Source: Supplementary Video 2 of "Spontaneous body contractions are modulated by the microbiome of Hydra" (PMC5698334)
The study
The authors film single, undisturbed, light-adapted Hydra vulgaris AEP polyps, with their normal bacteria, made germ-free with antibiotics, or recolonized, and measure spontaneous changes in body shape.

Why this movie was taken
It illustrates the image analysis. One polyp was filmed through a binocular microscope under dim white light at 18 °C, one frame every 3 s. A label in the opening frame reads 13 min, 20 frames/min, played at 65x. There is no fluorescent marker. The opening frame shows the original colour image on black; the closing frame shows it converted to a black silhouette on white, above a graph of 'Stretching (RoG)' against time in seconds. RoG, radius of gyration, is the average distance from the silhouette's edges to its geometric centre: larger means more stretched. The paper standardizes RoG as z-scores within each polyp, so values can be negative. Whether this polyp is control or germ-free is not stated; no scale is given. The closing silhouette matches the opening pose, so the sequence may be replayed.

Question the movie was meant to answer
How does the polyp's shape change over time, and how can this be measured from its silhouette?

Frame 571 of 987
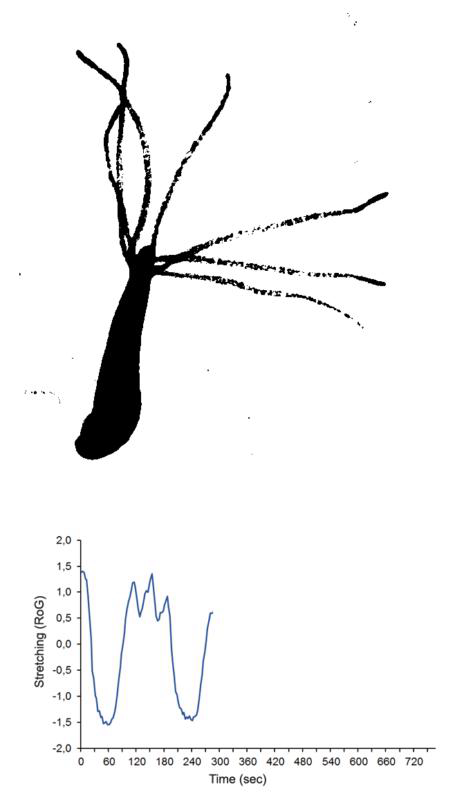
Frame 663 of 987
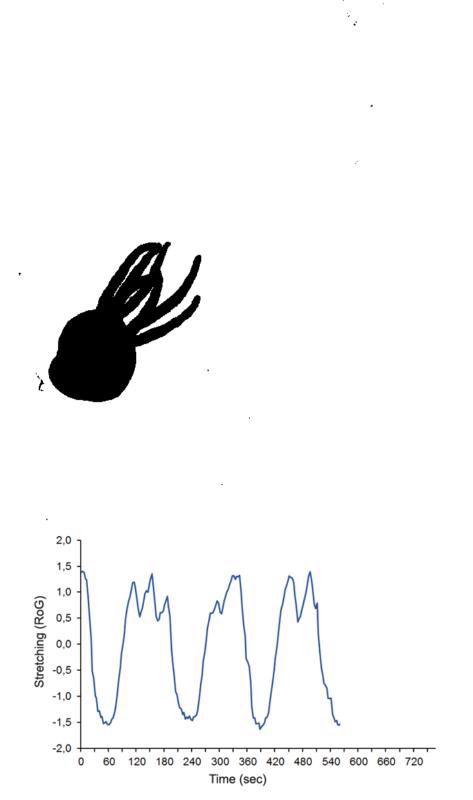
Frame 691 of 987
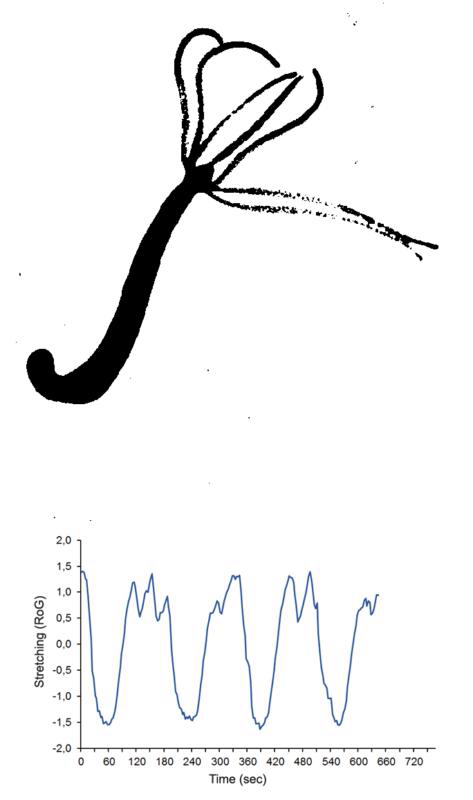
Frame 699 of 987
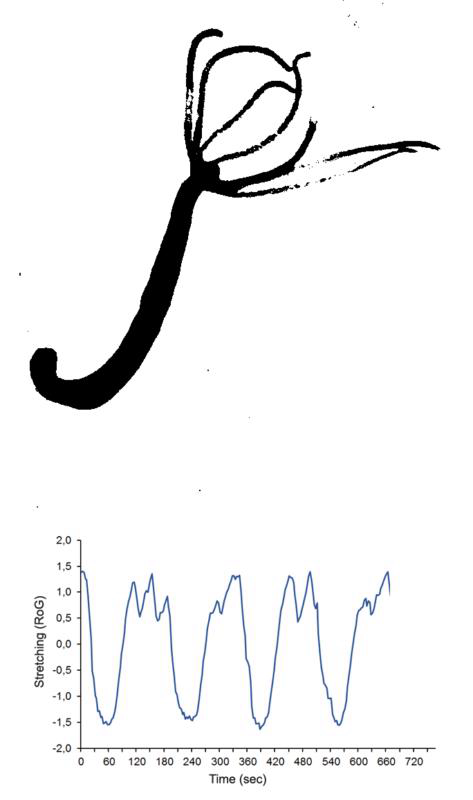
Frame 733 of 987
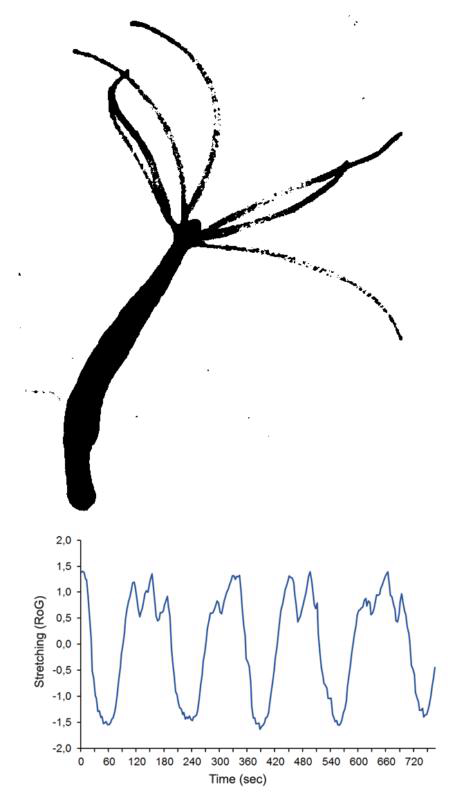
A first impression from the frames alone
Tentacle-only contraction recurs at a fixed delay after each body contraction. Seen: during each of the four complete recoveries RoG dips near 130, 300, 470 and 630 s while the column stays long or keeps lengthening and some tentacles are short and thick. The dips follow the preceding RoG troughs by about 65-80 s. Inference: a delay this similar suggests the tentacle event is coupled to the body contraction cycle, for example by release from inhibition or by the return of stretch, and is not an independent random event. Established: tentacle pulses are known as separate electrical events in Hydra, but a constant phase relation to the contraction cycle is not explained by the background. Four events in one polyp is a small sample.

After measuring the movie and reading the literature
Hydra tentacles shorten alone between whole-body contractions
In one Hydra polyp, several tentacles shortened while the body kept lengthening, 60-81 seconds after the contraction low point in 4 of 4 filmed cycles, but other tentacle shortenings occurred too and the similar timing could be chance.

Two tests that the claim needs could not be run: the timing in other polyps, and tracking of each tentacle. Supplementary Video 1 is the same animal and sequence at better resolution. Everything below concerns one polyp and four complete cycles.

A Hydra polyp periodically shrinks to a ball and re-extends. The first reader noticed that in each re-extension the silhouette measure dips while the body stays long, and proposed tentacle contractions at a fixed delay.

The event is real. Recomputed at three thresholds, the radius of gyration keeps the main dips. In 4 of 4 recoveries the column lengthened through the dip (for example 369 to 429 px around 468 s) while the tentacle index fell (179 to 109 px). In the colour frames some tentacles become short and thick while others stay long.

The fixed delay is less secure. The dips follow the troughs by 69, 60, 81 and 72 s. But tentacles also shorten without column shortening at 183, 333 and 663 s, shortly before the next contraction in 3 of 4 cycles, so there are seven such episodes rather than four. The early event holds in 4 of 4 cycles at criteria of 5-8%, with onset delays of 42-66 s, but is missed in at least 1 of 4 at strict criteria. Random placement of the same number of dips gives delays this similar in 5-12% of trials; other random models give 3-35%. The tightest onset spread (SD 4.5 s) was not tested against a random model. The delay to the next contraction varies more than the delay from the last, which would fit a reset, but four cycles cannot decide.

I favour tentacle contractions generated separately from the column and visible only once the tentacles have re-extended (inference, about 60%). Real locking to the body contraction remains possible (about 30%). Nothing here tests inhibition, stretch or a pacemaker.

The source paper plots the dips in the graph of Video 2 and shows unlabelled dips in Fig 2b. Figures 1, 3 and 4, the supplementary PDF and the Methods do not treat tentacle timing. Tentacle pulses distinct from contraction bursts are already published (PMC8324302), and PMC8144215 reports early activity of tentacle-base neurons at contraction onset. Only the delay might be new, and the older electrophysiology could not be read. Hours-long films of many polyps, with each tentacle tracked, would settle it.

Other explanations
(1) Real time-locking, by rebound from inhibition or by reset of a tentacle pacemaker (about 30%). For: early event in 4 of 4 cycles at moderate criteria, SD 4.5-10.7 s. Against: post hoc choice of the first event, one polyp, 5-12% under uniform placement, and loss of the pattern in at least 1 of 4 cycles at strict criteria. 
(2) Stretch trigger as tentacles reach full extension (about 7%). For: the events begin at a peak or plateau of the tentacle index. Against: in some cycles certain tentacles stay long throughout. Not separable from (1) here. 
(3) Threshold or projection artefact (under 3%). Against: three thresholds and raw colour frames agree. 
(4) Small column contraction: rejected for the four main dips, as the column lengthens; it does contribute at 165 and 507 s.

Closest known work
Nearest: PMC8324302 (opened). Electrical and muscle calcium recording separate whole-body contraction bursts from tentacle pulses located in the tentacle region. Same: tentacle-only contraction. Different: no phase relation to the burst in the passages read. What is left as possibly new is only the delay, seen in one polyp. 
PMC8144215 (opened): cites classical recordings of contraction burst and tentacle pulse as separate movement potentials, and finds tentacle-base and neck neurons active earlier at body contraction onset; it bears on the tentacle-first sequence before contractions, not on a delay after them. 
PMC5922975 (opened): automatic behaviour classes, says it does not capture single-tentacle behaviour or transition probabilities. 
PMC7452734 (opened): cites Rushforth and Burke 1971 on pacemaker activity of isolated tentacles, which I could not read. 
PMC10396340 (opened), PMC10770230 (opened), PMC3882753 (opened): no tentacle phase in the passages read. 
PMC10942621 and PMC13690700 (opened): no match for tentacle contraction terms.

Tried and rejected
Independent repeat in Supplementary Video 1: rejected, same animal and sequence. First segmentation script failed; the second counted tentacle bases as column and was replaced by a brightness and width rule, still unreliable in some fully contracted frames and near 189 s. Circular shift of events: 46% of usable shifts gave a similar SD, but only 50 were usable and shifting keeps the near-periodic spacing, so it is not a valid test. Angular kymograph shows staggered shortening but cannot follow tentacle identity. Threshold artefact rejected. Sensitivity to event criterion run late and partly against the claim. Not possible here: more polyps, hours-long films, electrical or calcium signals.

